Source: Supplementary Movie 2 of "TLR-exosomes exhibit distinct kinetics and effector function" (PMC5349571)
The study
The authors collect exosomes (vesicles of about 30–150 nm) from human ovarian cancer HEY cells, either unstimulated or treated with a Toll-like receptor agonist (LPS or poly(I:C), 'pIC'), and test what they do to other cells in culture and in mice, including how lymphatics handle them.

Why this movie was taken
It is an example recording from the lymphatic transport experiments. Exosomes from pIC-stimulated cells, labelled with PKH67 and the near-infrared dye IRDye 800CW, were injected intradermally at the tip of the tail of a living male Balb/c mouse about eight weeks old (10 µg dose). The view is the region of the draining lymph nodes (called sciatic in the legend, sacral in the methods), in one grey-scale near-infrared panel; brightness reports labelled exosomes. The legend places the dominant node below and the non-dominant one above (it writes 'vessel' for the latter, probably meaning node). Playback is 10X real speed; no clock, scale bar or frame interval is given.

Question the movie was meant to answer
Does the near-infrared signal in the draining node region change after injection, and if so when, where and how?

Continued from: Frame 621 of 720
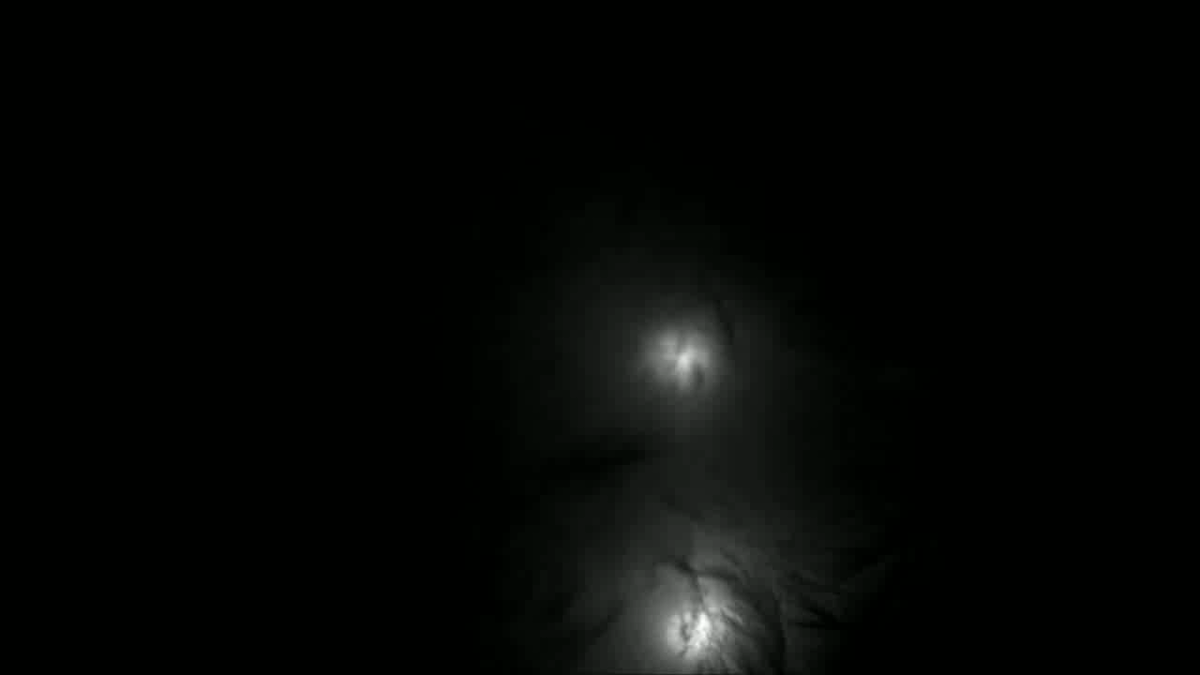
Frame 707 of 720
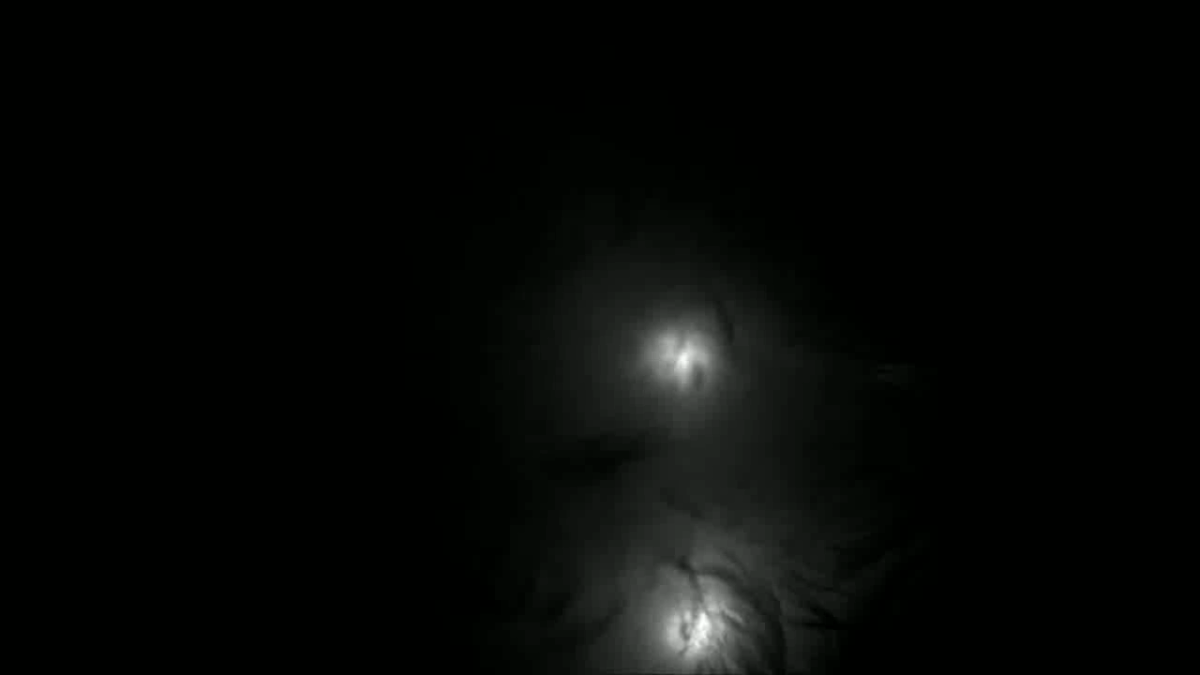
The non-dominant node takes in one more packet of labelled exosomes, while the dominant node stays close to its plateau. From 621 the non-dominant core is flat for almost fifty frames, rises by about an eighth between roughly 667 and 685, and is flat again to 707. The step is confined to that node and its halo, so it is not flicker. The dominant node's core and its unsaturated surroundings gain only about three per cent, which supports the levelling off I suggested at 621.

The longer wait before this step suggests that packets are reaching the weaker route less often, as the tail depot empties or pumping slows, though one interval is thin evidence. Between packets neither node loses visible label. Even with no visible inflow, the non-dominant node does not fade, which favours retention over a balance with rapid outflow. Capture by sinus macrophages would do this: in earlier work with exosomes from unstimulated HEY cells, exosomes in these nodes were found with macrophages at 2 hours [PMC4834495]. Slow washout would still be missed here. The gap between the nodes still shows only diffuse glow, giving no new support for overflow.

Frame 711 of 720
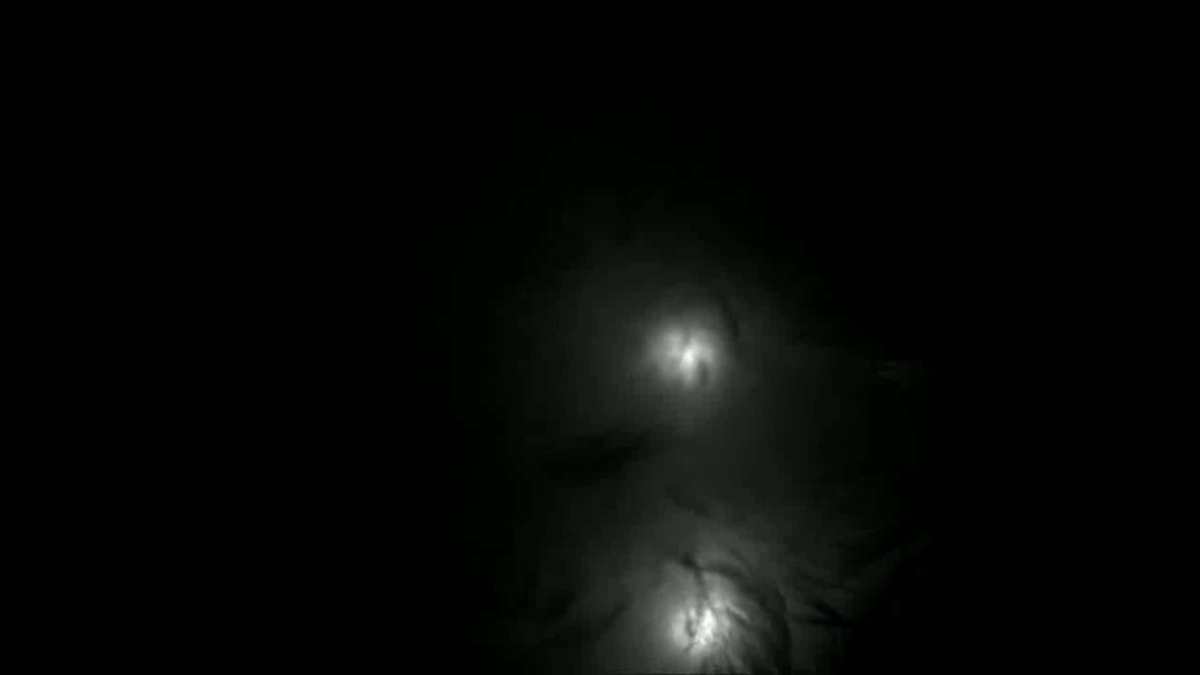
Both nodes keep their label over this short interval, and neither measurably fills nor empties. What changes is the mouse's position. The two nodes, the creases crossing them and the dark fold between them all shift slightly in the same direction, while each node's core and halo keep nearly the same brightness and shape. Lymph flow would redistribute label within or between nodes, and would not carry unlabelled skin creases along, so this is body movement. A breath, a small twitch or a slight shift of the tail base could cause it; four frames cannot distinguish these.

The dark notch over the non-dominant node travels with it, as expected if both belong to the same moving tissue, though this does not show their depth. Signal that survives the shift unchanged also argues against a fixed optical artefact at either site. The motion says nothing new about macrophage capture versus balanced inflow and outflow.

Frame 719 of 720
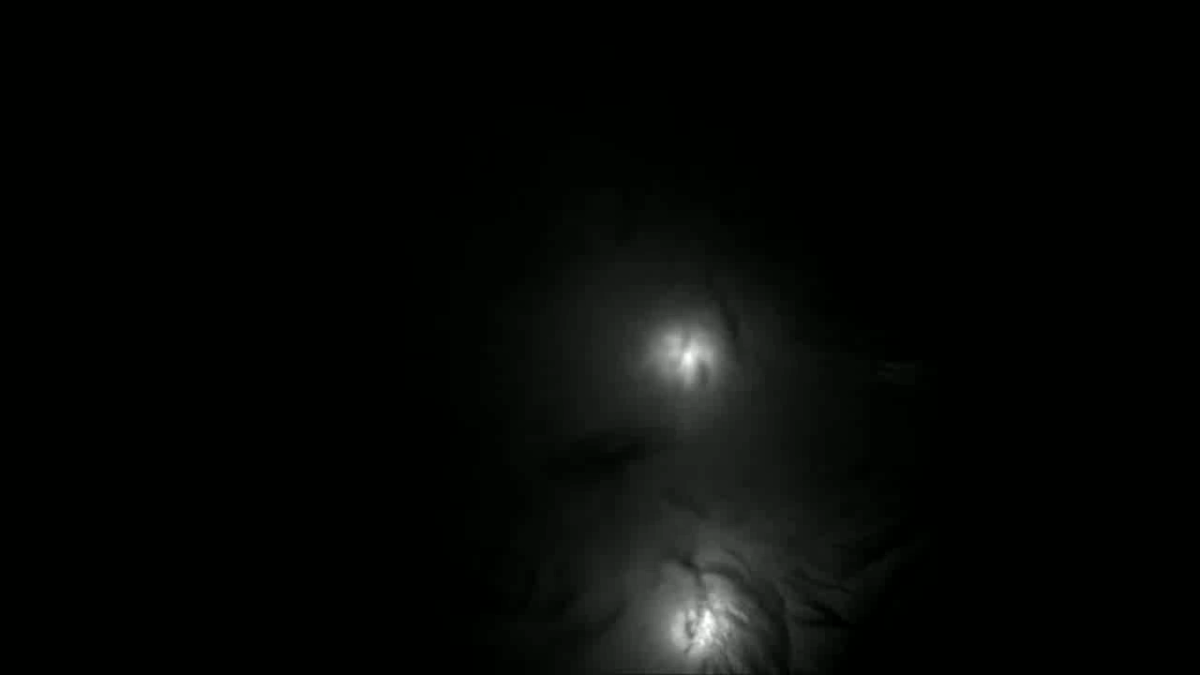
Both draining nodes still hold their labelled exosomes as the recording ends, with no measurable washout over these last frames. Each core keeps its place, and the slight changes in glow and in the creases between the nodes are no larger than flicker or small skin movements.

Taken as a whole, the movie shows lymph bringing label first to the dominant node, from about frames 225–233, and then to the non-dominant node, barely from about 285 and plainly by 309–317. Both fill in steps. Early on, the streaked area beside the dominant node brightens before each step and dims during it, most likely a feeding collector emptying packets into the node, although no single vessel was resolved. The dominant node later levels off while its neighbour still gains by steps, and neither visibly clears. Unequal flow through paired tail collectors probably explains the lag. Macrophage capture is a plausible reason that each gain is kept, though slow loss would be missed. Without unstimulated exosomes or free dye for comparison, this recording cannot tie the pattern to pIC stimulation or prove that the vesicles arrived intact.

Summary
Lymphatics in the mouse tail drain fluid and exosome-sized particles from the dermis. Known from other work, collecting vessels pump this lymph in packets to nodes near the tail base, where sinus macrophages can capture particles. The recording fits that route. Through frame 219 neither node rises visibly above tissue background; a jump in background at 43–47 is an imaging change. Label becomes visible at the dominant node around frames 225–233, and at the non-dominant node barely from about 285 and plainly by 309–317. The dominant node fills in steps, and a streaked area beside it brightens before each early step and dims during it, most likely its feeding collector discharging. Between 359 and 361 everything darkens by one common rule, a rescale with a raised cutoff rather than clearance. From 361 both nodes keep rising in steps, together at first. The dominant node nearly levels off after about 560, while the non-dominant node still steps up near 579, 609 and 675. Both remain labelled at 719.

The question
Yes, the near-infrared signal changes: two fixed foci appear and strengthen where the legend places the nodes, dominant first by about 60 frames. Frames 47–219 are the usable dark baseline, 225–317 the onsets, and 361–719 further filling, then slowing, without visible washout. Where and in what order are clear. How is partly answered: stepwise gains and the pulsing area beside the dominant node support pumped delivery in packets, each of which the node keeps. When is uncertain, since there is no clock and injection is not seen. In closely similar earlier experiments imaging ran at one frame per second from just before injection [PMC4834495]; if that holds here, label shows at about 4 and 5 minutes. The dominant core reaches the display limit, which may hide some filling. Freed dye cannot be excluded, and nothing here isolates the effect of pIC.

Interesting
First, the nodes fill by steps, and the area beside the dominant node loads and empties in time with them: it peaks near 257, 278, 303 and 339, and the node rises fastest near 261, 283, 307 and 341. I am confident of the timing and fairly confident of the collector reading; repeated body movement is the alternative. Imaging tail collector and node together, with a record of breathing and movement, would test it.

Second, the weaker node catches up. Allowing for the cutoff at 361, its signal grows roughly twelvefold by 719 against less than threefold for its partner. The nodes step together until about 515 and separately afterwards. The companion tail recording shows a bright branch linking two lit collectors, so a partly shared supply is possible, but that is a guess here. Unsaturated imaging with tracer on each side of the tail would test it.

Third, neither node loses visible label between steps, even during long flat stretches. Macrophage capture is plausible: with exosomes from unstimulated HEY cells, label stayed in these nodes for two days, with macrophages at 2 hours and also B cells by 2 days [PMC4834495]. Depleting sinus macrophages, and comparing free dye and unstimulated exosomes, would test it.

